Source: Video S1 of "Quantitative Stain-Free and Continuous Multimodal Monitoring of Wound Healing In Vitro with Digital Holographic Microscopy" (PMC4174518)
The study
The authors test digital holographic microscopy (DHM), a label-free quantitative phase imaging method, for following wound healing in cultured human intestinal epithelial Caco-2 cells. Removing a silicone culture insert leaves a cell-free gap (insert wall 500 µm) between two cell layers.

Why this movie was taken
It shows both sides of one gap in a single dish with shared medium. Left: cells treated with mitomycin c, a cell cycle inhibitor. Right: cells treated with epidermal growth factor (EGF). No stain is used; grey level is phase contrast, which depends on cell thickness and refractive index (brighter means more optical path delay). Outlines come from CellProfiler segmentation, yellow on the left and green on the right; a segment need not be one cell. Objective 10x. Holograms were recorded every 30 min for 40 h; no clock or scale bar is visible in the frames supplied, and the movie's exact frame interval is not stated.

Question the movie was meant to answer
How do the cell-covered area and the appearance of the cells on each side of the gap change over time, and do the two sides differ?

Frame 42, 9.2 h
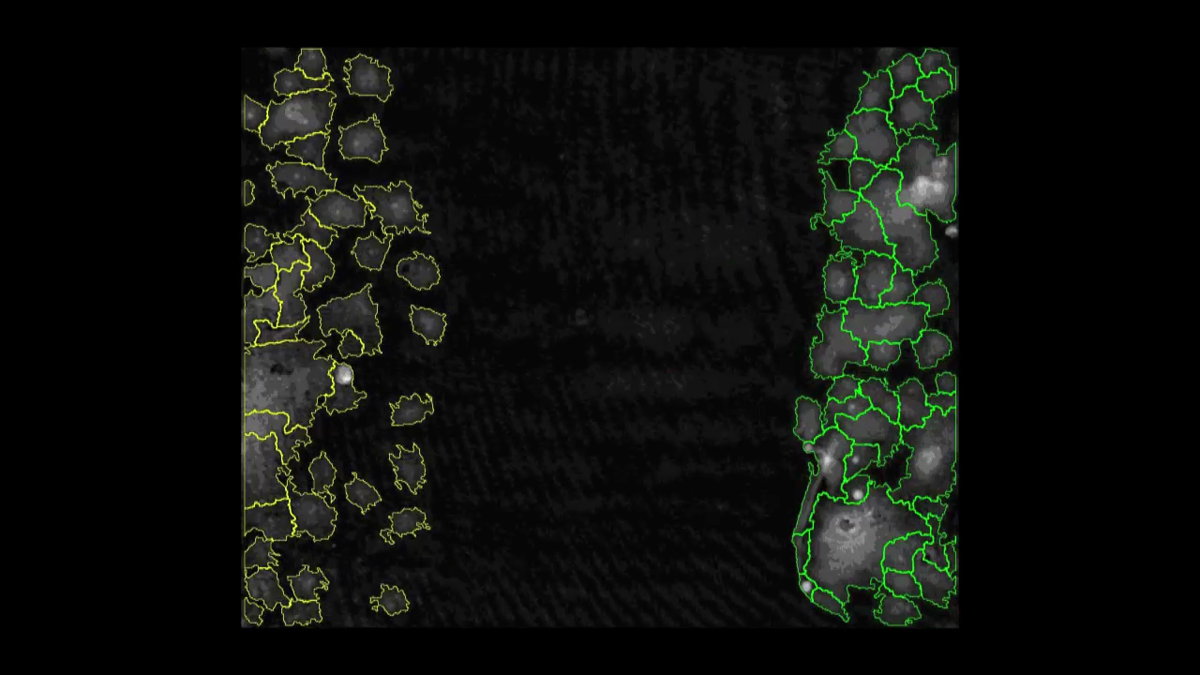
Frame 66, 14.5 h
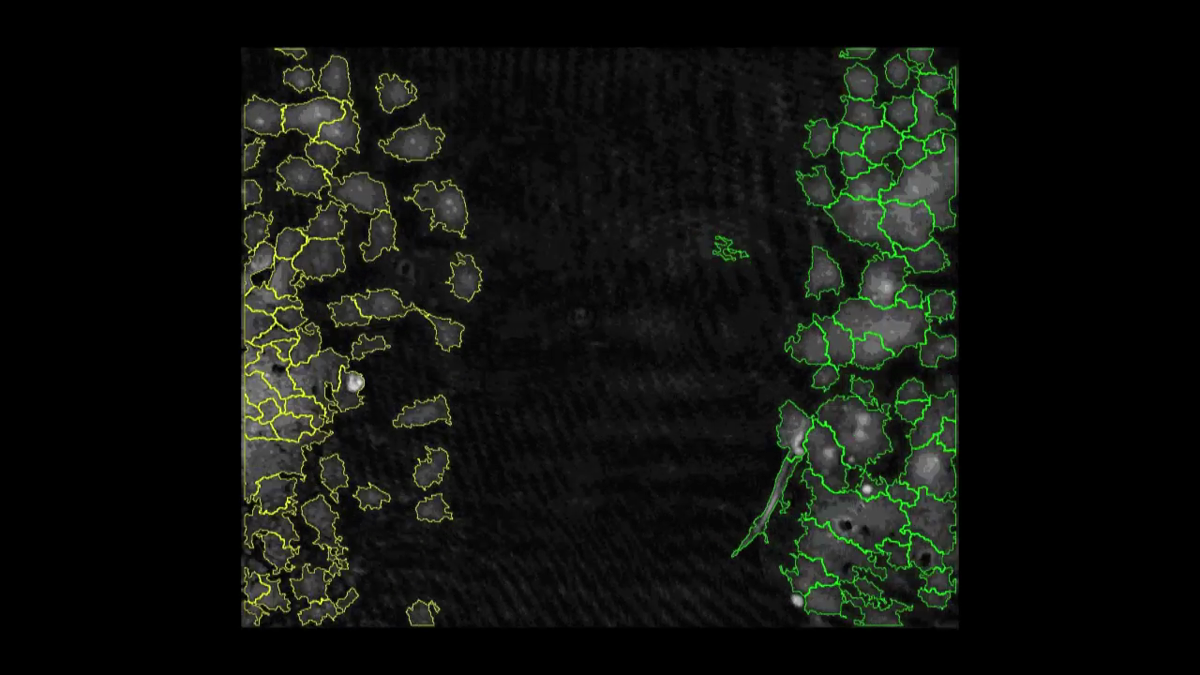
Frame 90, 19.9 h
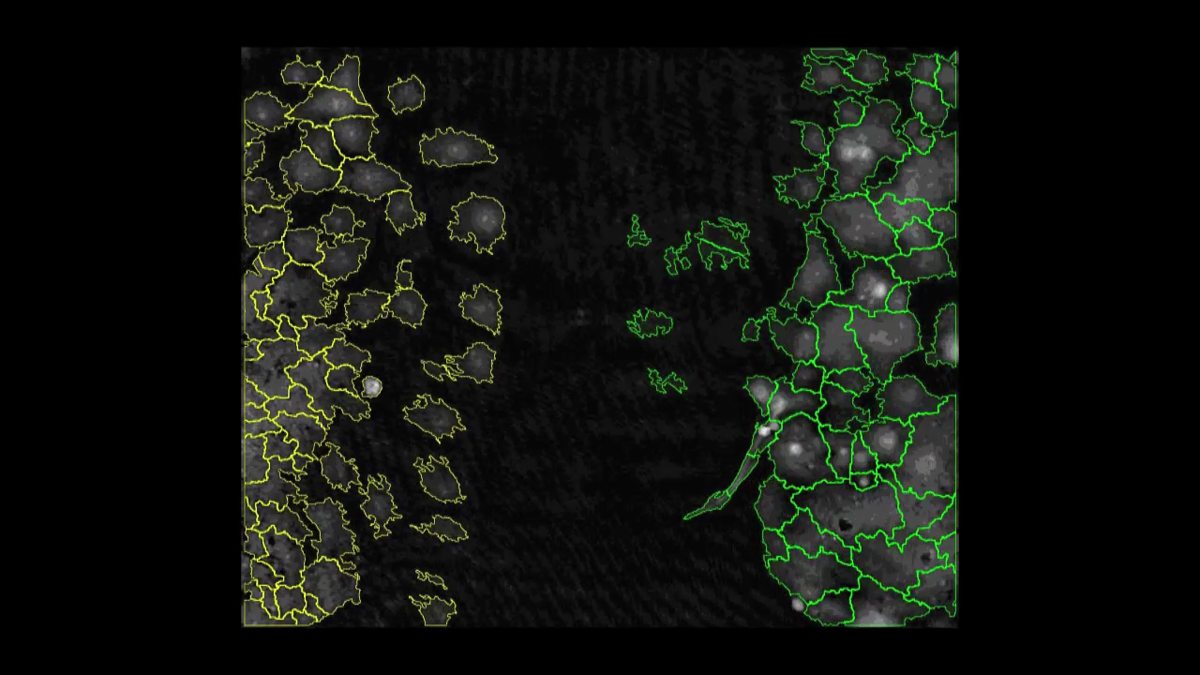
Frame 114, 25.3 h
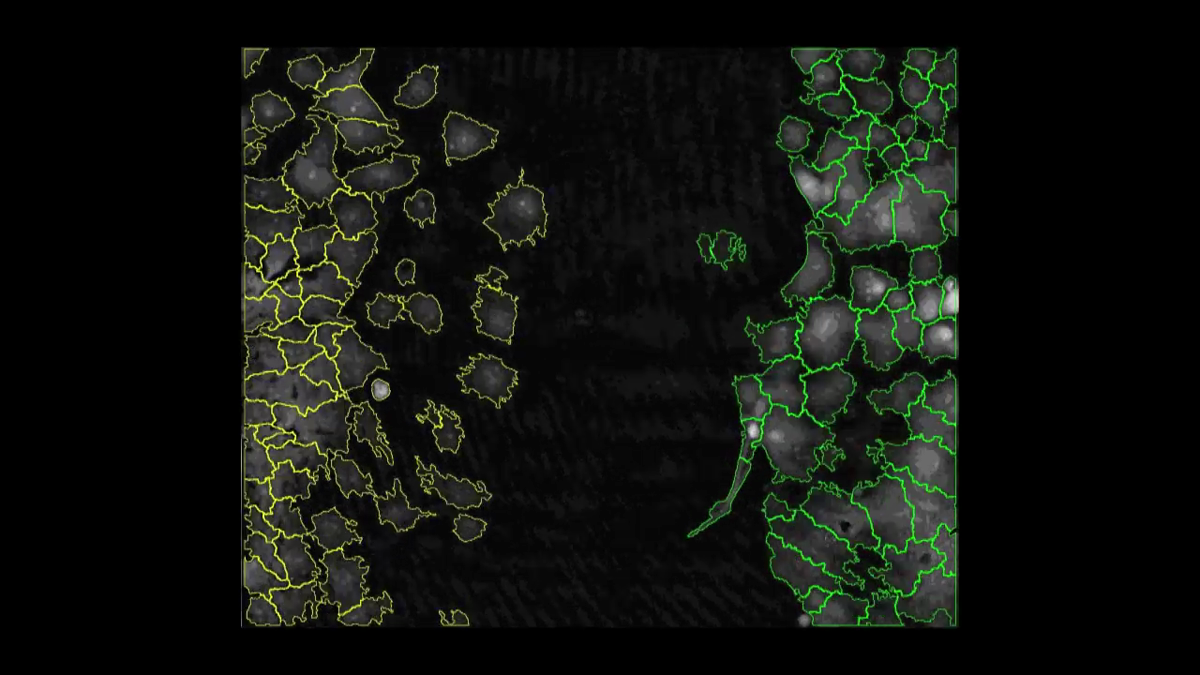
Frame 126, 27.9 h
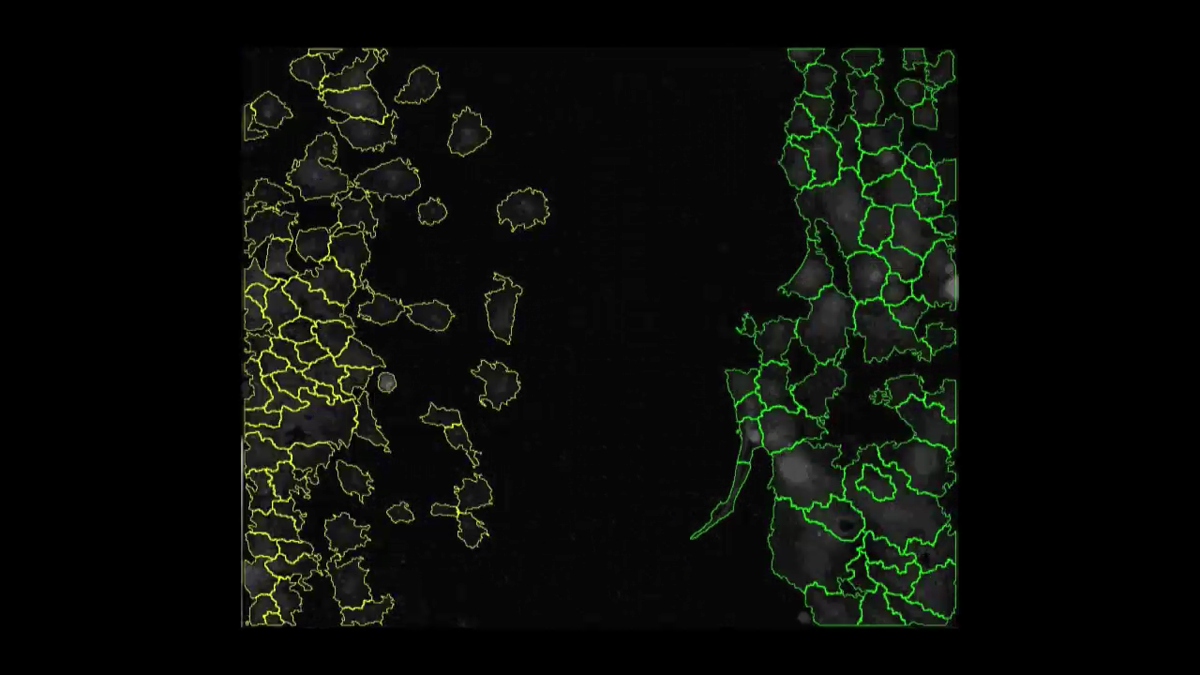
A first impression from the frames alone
A ribbon-like marginal cell swaps ends and repeatedly docks, bridges and releases. Seen: a thin element roughly ten times longer than wide swings into the gap by about 10 h, appears detached at 11.4 h, reattaches by its upper end, sweeps its tip outward, swings back, bridges a notch, releases at 36.6 h, docks by 37.5 h and releases by 39.8 h. Inference: rapid adhesion turnover and a possible mechanical link between margin parts. Its function is unproven, and it does not prevent the lower front retreating.

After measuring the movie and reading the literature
A slender strip swings at a wound's edge
One strip about 100 micrometres long on the edge of a healing cell layer swings and changes which part of the edge it touches, but whether it is a living cell that grips and lets go was not tested.

What could not be tested comes first: the movie carries no stain, was sampled every 30 min and contains one such object, so life, adhesion and force cannot be decided.

What is seen is a thin strip at the edge of the EGF-treated Caco-2 layer. From 8.7 h it is visible in 59 of 59 distinct images, and the authors' unsegmented phase images show it at 20 and 40 h. A similar strip is present by 1.3 h, but it is lost from view at 7.8-8.3 h, so the two are only probably the same. When wholly exposed it measures 95-99 um end to end in 5 of 5 images.

Most of the reported motion is right. The upper end swings into the gap by 9.8 h. Once, near 12.3 h, the strip turns 44 degrees within one recording interval: its upper end arrives at a marginal cell and its tail becomes free. Later the tail swings back and lies against the sheet in 10 of 10 images from 31.3 to 36.2 h.

The docking account needs correction. Three tail dockings were counted, all by movement of the tip. Of three separations, one (36.6 h) is retreat of the sheet by about 15 um while the tip stays still; in the other two the tip moved. The last 'release' is misdated: the tail is apart at 39.3 h and back within 4-5 um by 39.8 h. The apparent detachment at 11.4 h is a 6 um gap between outlines with faint material beside it, so contact is not excluded.

Identity is open. Constant form, a hinge that travels with the margin and raised optical density lead me to favour a flexible remnant carried by cells, at about 55%. A living spindle cell is about 33%: EGF is reported to make Caco-2 fusiform, a swelling may be a nucleus, and tip-led docking with five hours of contact fits it. A foreign fibre is about 11%. Several measurements count against passivity, and optical density rests on uncalibrated grey levels, so this preference is weak. Active adhesion turnover and tethering remain possible but untested.

Figures 4-6, Video S2 and Table S2 add nothing on the strip. Known bridges across gaps are contractile multicellular tissue. What remains new is the time course of one unidentified strip: curious, of low interest unless repeated with stains.

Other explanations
(1) Living spindle-shaped Caco-2 cell, about 33% (including about 8% in which it actively swaps adhesions and links margin parts). For: nucleus-like swelling, tapered tail, tip-led dockings, 5 h of continuous tail contact; EGF makes Caco-2 cells fusiform (PMC7048944). Against: no visible change of form, only one such object, 44-degree turn in one interval with no visible spread front. Load bearing has no test: the sheet edge retreated 15 um when contact was lost, which fits either loss of a tether or margin pull-away, and went on retreating during re-docking. (2) Silicone sliver, lint or other foreign fibre, about 11%. For: fibre-like shape and raised optical delay; beginning near an insert-cut edge. Against: a solid fibre about 5 um thick of index about 1.5 in medium 1.339 would delay light by about 0.8 um, more than one 532 nm wave, and no wrapped phase is seen along it; a thinner fibre or silicone is not excluded. (3) The object as a segmentation or display artefact, under 1%: it is in the unsegmented phase images of Figure 2B. Segmentation does exaggerate gaps, because outlines drop the thin tail (frames 55, 60, 156, 165) and frames 162-164 and 174-176 are dim.

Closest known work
Nearest: PMC7048944 (opened): EGF (100 ng/mL, 24 h) turns Caco-2 from connected ovals to loose, long fusiform cells. Same: line, EGF, elongated form. Differs: no wound-edge swinging; identity here unproven. PMC4309897 (opened): actin cables and suspended keratinocyte sheets close non-adherent gaps. Same: tissue spanning unattached gaps. Differs: multicellular, contractile. PMC5790375 (opened): collagen projections at a zebrafish fin wound edge. Same: slender element at a wound edge. Differs: identified collagen, many fibres, live animal. PMC3167843 (abstract only): edge retraction when cell contacts are cut. PMC4174518 (source, opened): pictures the object, does not describe it. Left as new: only the time course of one unidentified strip changing contact points. Nine searches found no match.

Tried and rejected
My first claim that the margin, not the strip, accounts for release was narrowed: true in 1 of 3 separations. My first claim of sheet-like optical delay (straight-line sample, 55 vs 53) was replaced: with outlines excluded, strip peaks exceed sheet medians. Automatic path lengths failed in several frames (frame 45: 194 +/- 24 px for a 148 px chord; frame 144 +/- 44 px), so hand-read chords are used. Ridge sampling missed the strip in frame 57 of a check. The left-bead tracker probably locked on another object, so no drift correction was made; angles and tip-to-sheet distances do not need one. Margin scan gave a failed value at frame 153, y=530 (870). Outline distances depend on segmentation. Searches for insert-edge debris and cell-moved fibres found nothing close.

